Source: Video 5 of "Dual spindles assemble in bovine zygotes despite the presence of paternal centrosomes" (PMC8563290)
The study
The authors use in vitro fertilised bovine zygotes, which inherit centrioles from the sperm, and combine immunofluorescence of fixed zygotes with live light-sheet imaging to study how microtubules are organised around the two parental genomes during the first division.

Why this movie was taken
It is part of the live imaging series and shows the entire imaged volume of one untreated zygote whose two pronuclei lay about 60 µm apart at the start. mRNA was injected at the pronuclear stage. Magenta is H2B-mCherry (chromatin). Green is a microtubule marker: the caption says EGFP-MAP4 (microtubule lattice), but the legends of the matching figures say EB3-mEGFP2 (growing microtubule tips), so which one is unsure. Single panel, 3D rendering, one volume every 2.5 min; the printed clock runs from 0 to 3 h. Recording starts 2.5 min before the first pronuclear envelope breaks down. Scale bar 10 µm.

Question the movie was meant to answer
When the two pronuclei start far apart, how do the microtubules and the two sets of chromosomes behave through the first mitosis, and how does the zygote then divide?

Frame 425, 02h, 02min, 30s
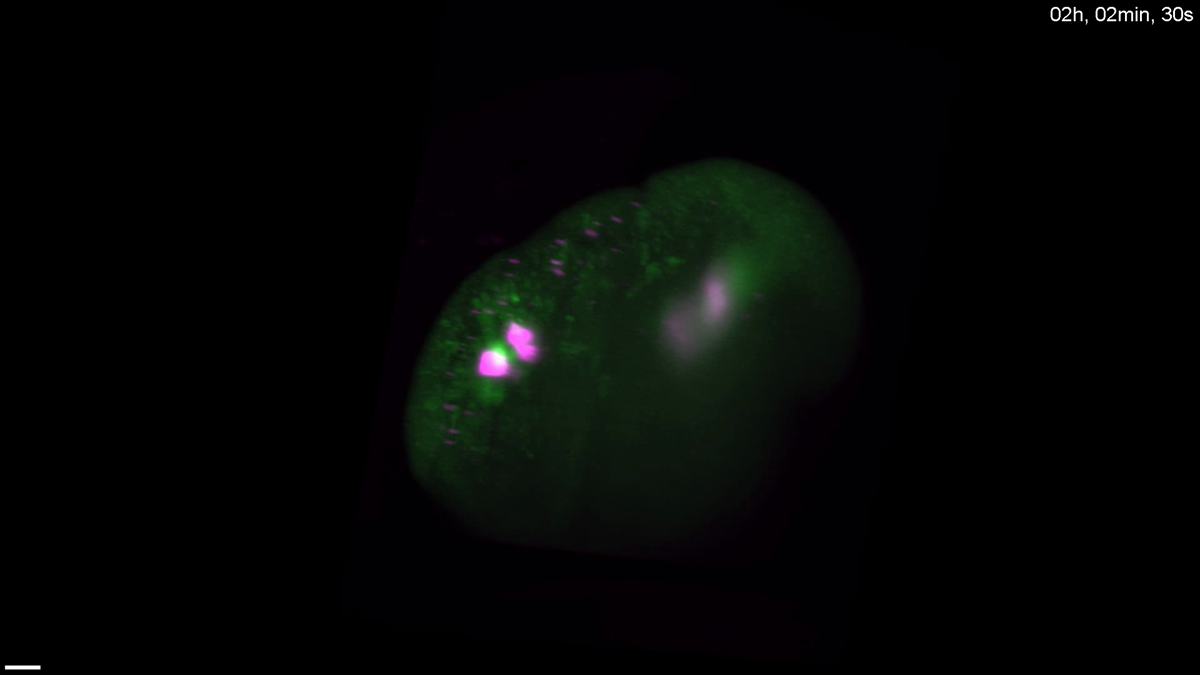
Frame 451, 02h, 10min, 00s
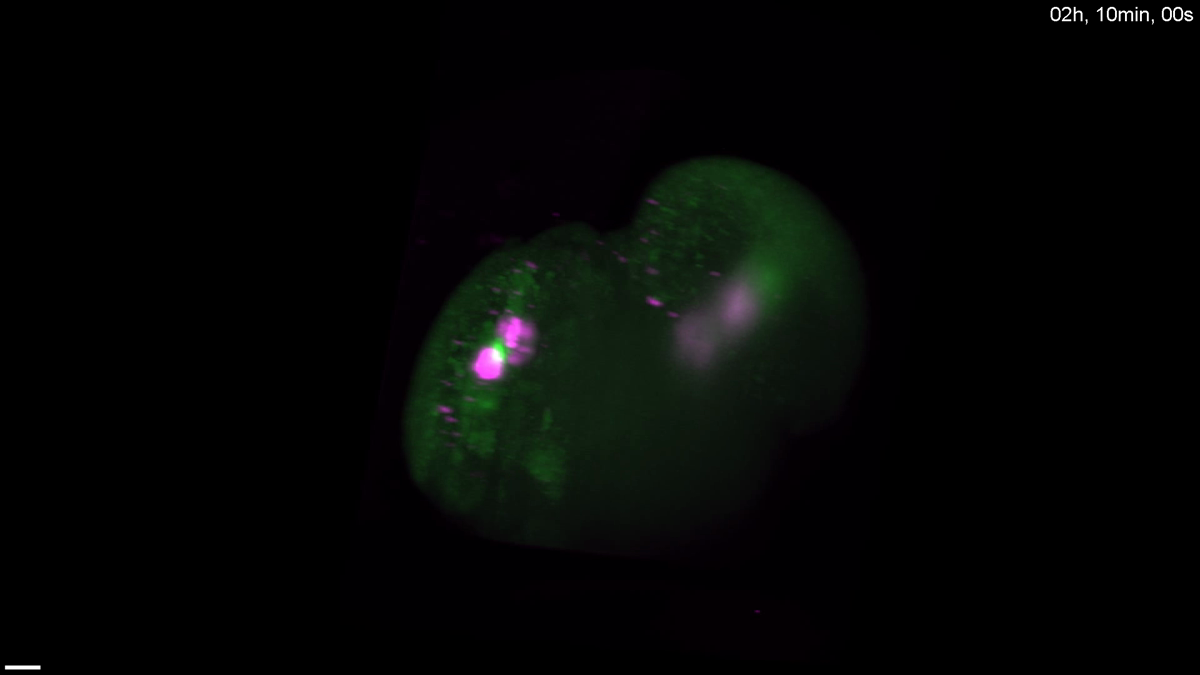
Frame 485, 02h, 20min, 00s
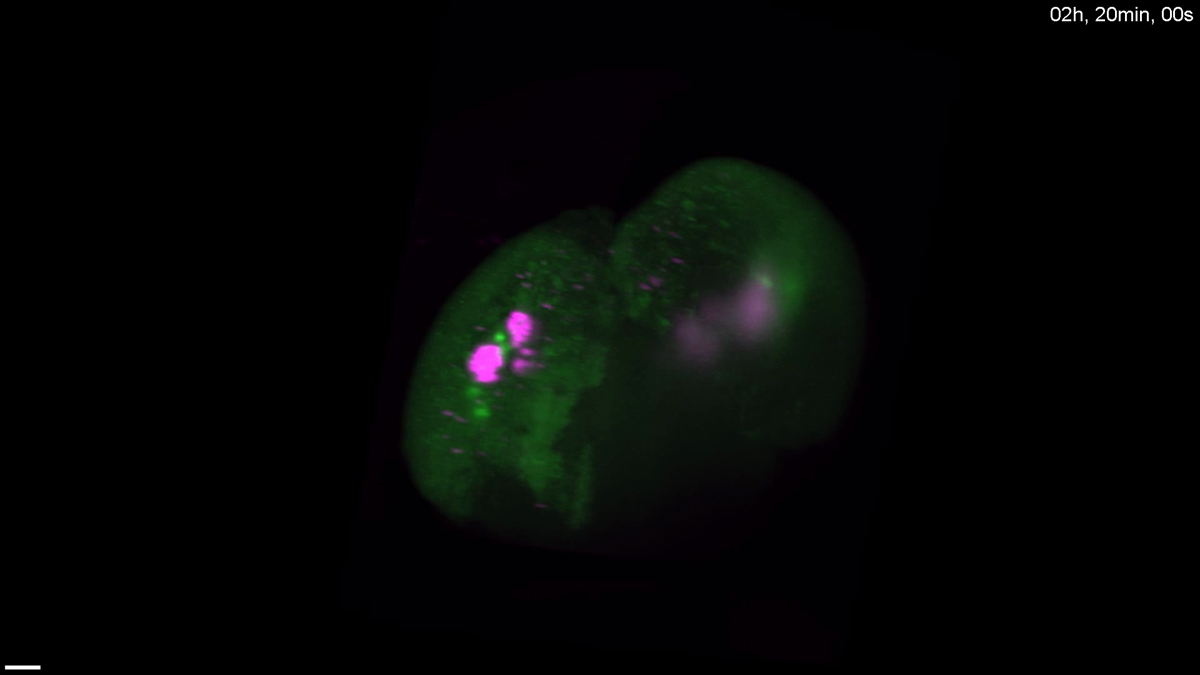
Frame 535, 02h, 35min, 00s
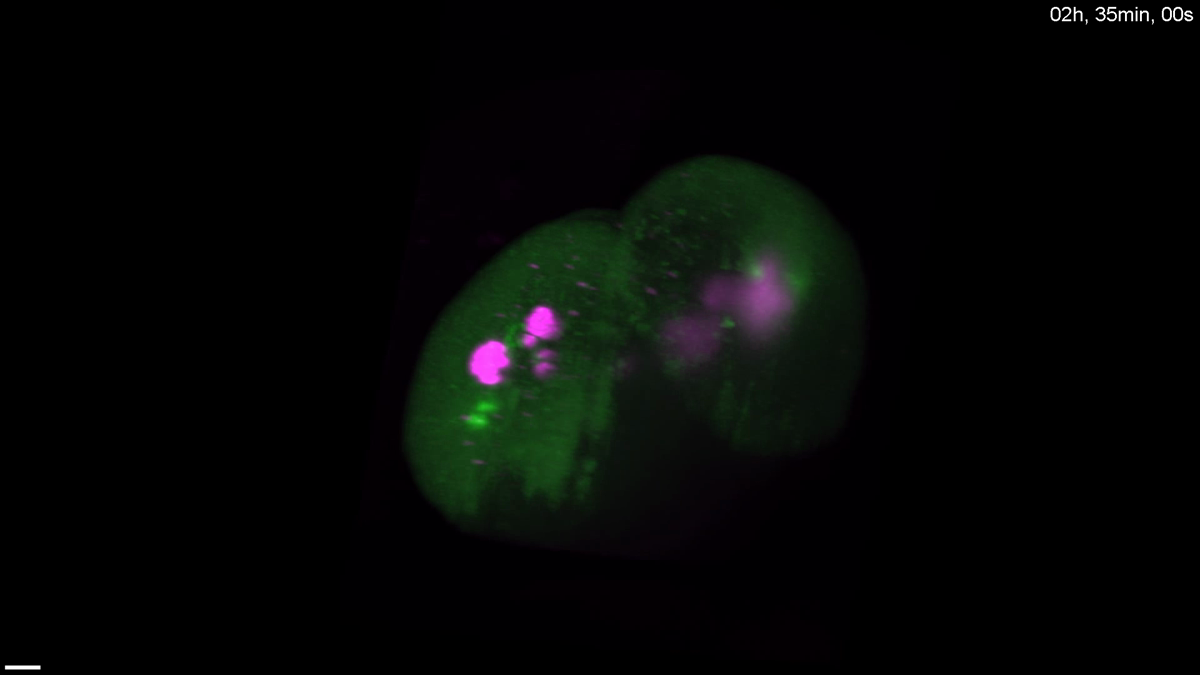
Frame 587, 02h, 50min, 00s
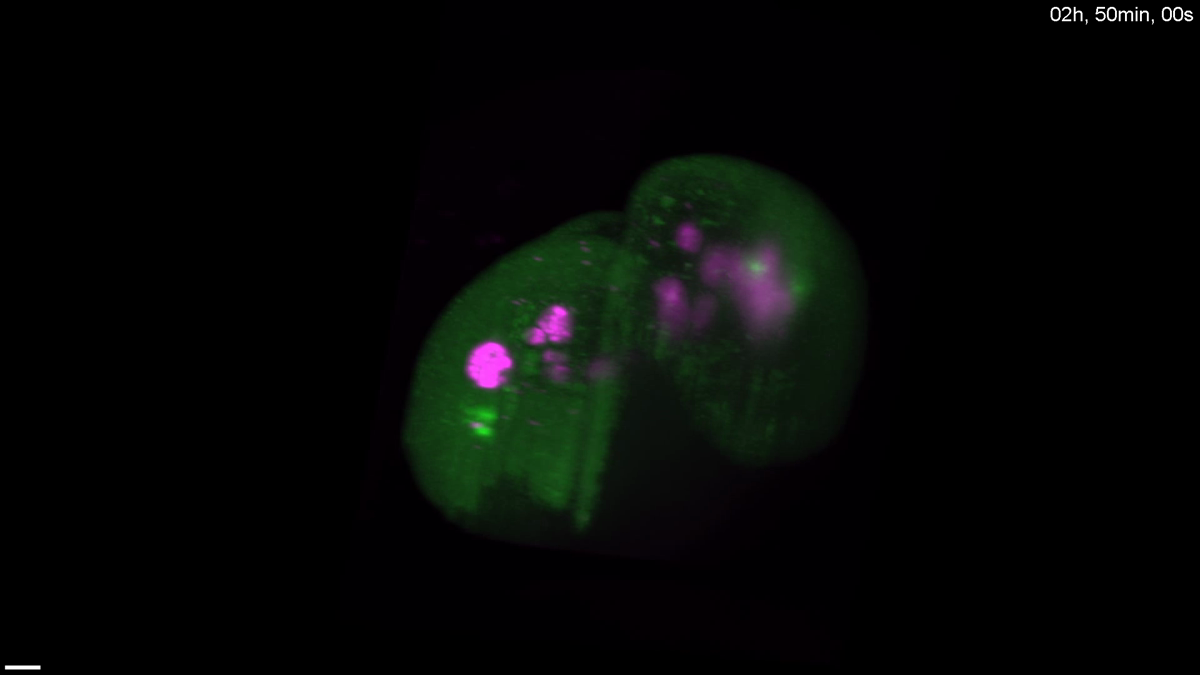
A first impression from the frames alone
Cleavage appears to separate the two parental genomes while giving each blastomere both sister sets and a pair of centrosome-like foci. Seen: two spindles never join. After cleavage, both cortex-side sister groups lie in one body and both distant groups appear to lie in the other. Each body has one pair of microtubule foci. Inference: each blastomere could have normal DNA content and centrosome number but only one parent's genome, so counting chromosomes or centrosomes would miss the error. Established: segregation of whole parental genomes into different blastomeres is reported for bovine zygotes (PMC9528162). This movie may show the intermediate: one centrosome per distant pronucleus, two independent spindles and an inter-genome furrow. Depth blur leaves the partition probable only.

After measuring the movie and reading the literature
Split parental genomes, but purity is unproven
In one cow zygote whose two parental nuclei divided on separate spindles, most of each duplicated genome lay on its own side of deepening clefts with its own pair of microtubule foci, but a small piece of DNA of uncertain origin drifted from beside the far genome into the other side, so the film does not show two pure single-parent cells.

The tests that would settle the claim cannot be run here: there is no membrane marker, no second view of the whole film, no genotype and no centriole stain. This is one zygote of one, and the paper has only one distant case among 21 live zygotes.

A zygote normally copies both parental genomes to each daughter. Here the pronuclei began about 60 µm apart, and each genome formed its own spindle and had its own anaphase. The first reader proposed that cleavage then made two cells, each with both copies of one parent's genome and a normal centrosome number.

The coarse picture holds. The main chromatin masses remain apart, a cleft deepens between them, and each of the two bodies has one strong pair of microtubule foci. These fit one split sperm-derived centrosome per pronucleus, which is inferred. The upper cleft did not deepen steadily, and closure was not seen.

Purity is not shown. By 2 h 30 min a small chromatin patch lies outside the bright near edge of the cortex-side body. Over 30 min it moves 11.5 µm to a place inside that edge, beside that body's own fragments. My first tracker favoured this direction, so I repeated it with a symmetric window, forwards and without a path; all gave the same motion. Only 2 of 200 trackers seeded in empty places matched it, and the nearest cortex-side nucleus moved the opposite way.

Several measurements speak against calling this distant-genome DNA. Before 2 h 30 min the patch is no stronger than empty background, so its link to the distant sister rests on a shoulder seen by eye. Its summed signal then grows seven- to ninefold, so depth or unmasking is changing, and the body edge is threshold-dependent. I put distant origin plus entry at about one half.

The authors report multiple furrows and failed cytokinesis, marking four ingressions in another view. Fig. 1, 3, S1-S4 and S6 do not show the partition or the patch. The two near-pronuclei movies give joint anaphases instead.

Private spindles that send parental genomes to different cow blastomeres are already shown by genotyping and live imaging in PMC9528162. This is another case of that known kind. What is left is the paired foci in each body and the moving patch, whose source and cause are untested.

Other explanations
1. Two pure single-parent cells (first reader). For: main masses and foci pairs on opposite sides. Against: moving patch, failed cytokinesis. About 15%.
2. The patch is cortex-side chromatin, or another deep body, that became visible. For: brightness rises seven- to ninefold, no detection at 467-477, ends beside cortex-side fragments. Against: first clear position is outside the bright near edge, and the adjacent cortex-side nucleus moves oppositely. About 30%; this would rescue the partition.
3. Apparent motion from projection, refraction or depth change. For: single view, clefts reshaping. Against: steady 11.5 µm track, stationary large nucleus. About 20%.
4. Clefts without separation: a shared cytoplasm, so no blastomeres yet. For: authors' failed cytokinesis. Against: deep lower concavity and sharp near edges. About 55%; compatible with the best explanation.
5. More than two compartments in depth. For: four ingression arrows in Fig. S4F. Not testable here.
Rivals overlap, so figures do not add to 100%.

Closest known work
PMC9528162 (opened) is nearest: bovine heterogoneic division, with whole parental genomes in different blastomeres in 18 of 25 genotyped multipolar embryos (17 polyspermic, 1 monospermic), and a live two-pronuclear zygote whose genomes never met, formed two private spindles, and gave a mono-parental cell, a biparental cell with an extra parental set and an anuclear cell. Same: private spindles, abnormal cytokinesis, unequal sharing of genomes. Differs: there the spindles were perpendicular and one parental set was split between cells; here the main masses lie on opposite sides. Left as new: one pair of foci per body and the late moving patch, each 1 zygote of 1 and not genotyped.
PMC8563290 (source, opened): same zygote, spindles and furrow failure, no partition.
PMC9643329 (opened): human first mitosis, lagging chromosomes, micronuclei, one embryo with DNA masses going to one blastomere.
PMC11199590 (opened): human dual-like spindles leading to multinucleated two-cell embryos.
PMC5945782 (not opened; search result): live imaging of nuclear aberrations in bovine embryos.

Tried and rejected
A fixed-window patch search jumped to cortex-side spots and particles. Backward tracking replaced it, but its window was lopsided towards the reported direction; a symmetric window, forward runs, a path-free centroid and 200 empty-seed trackers were then run. Green edge at threshold 20 was useless, and at 30 it failed after frame 569. Patch DNA share was not estimated because depth changes brightness. Each volume is held for about 8 frames, so one frame per volume was used. A first silhouette script failed and was rerun. Seven searches found no report of such a crossing fragment, which covers only titles and abstracts of open papers.

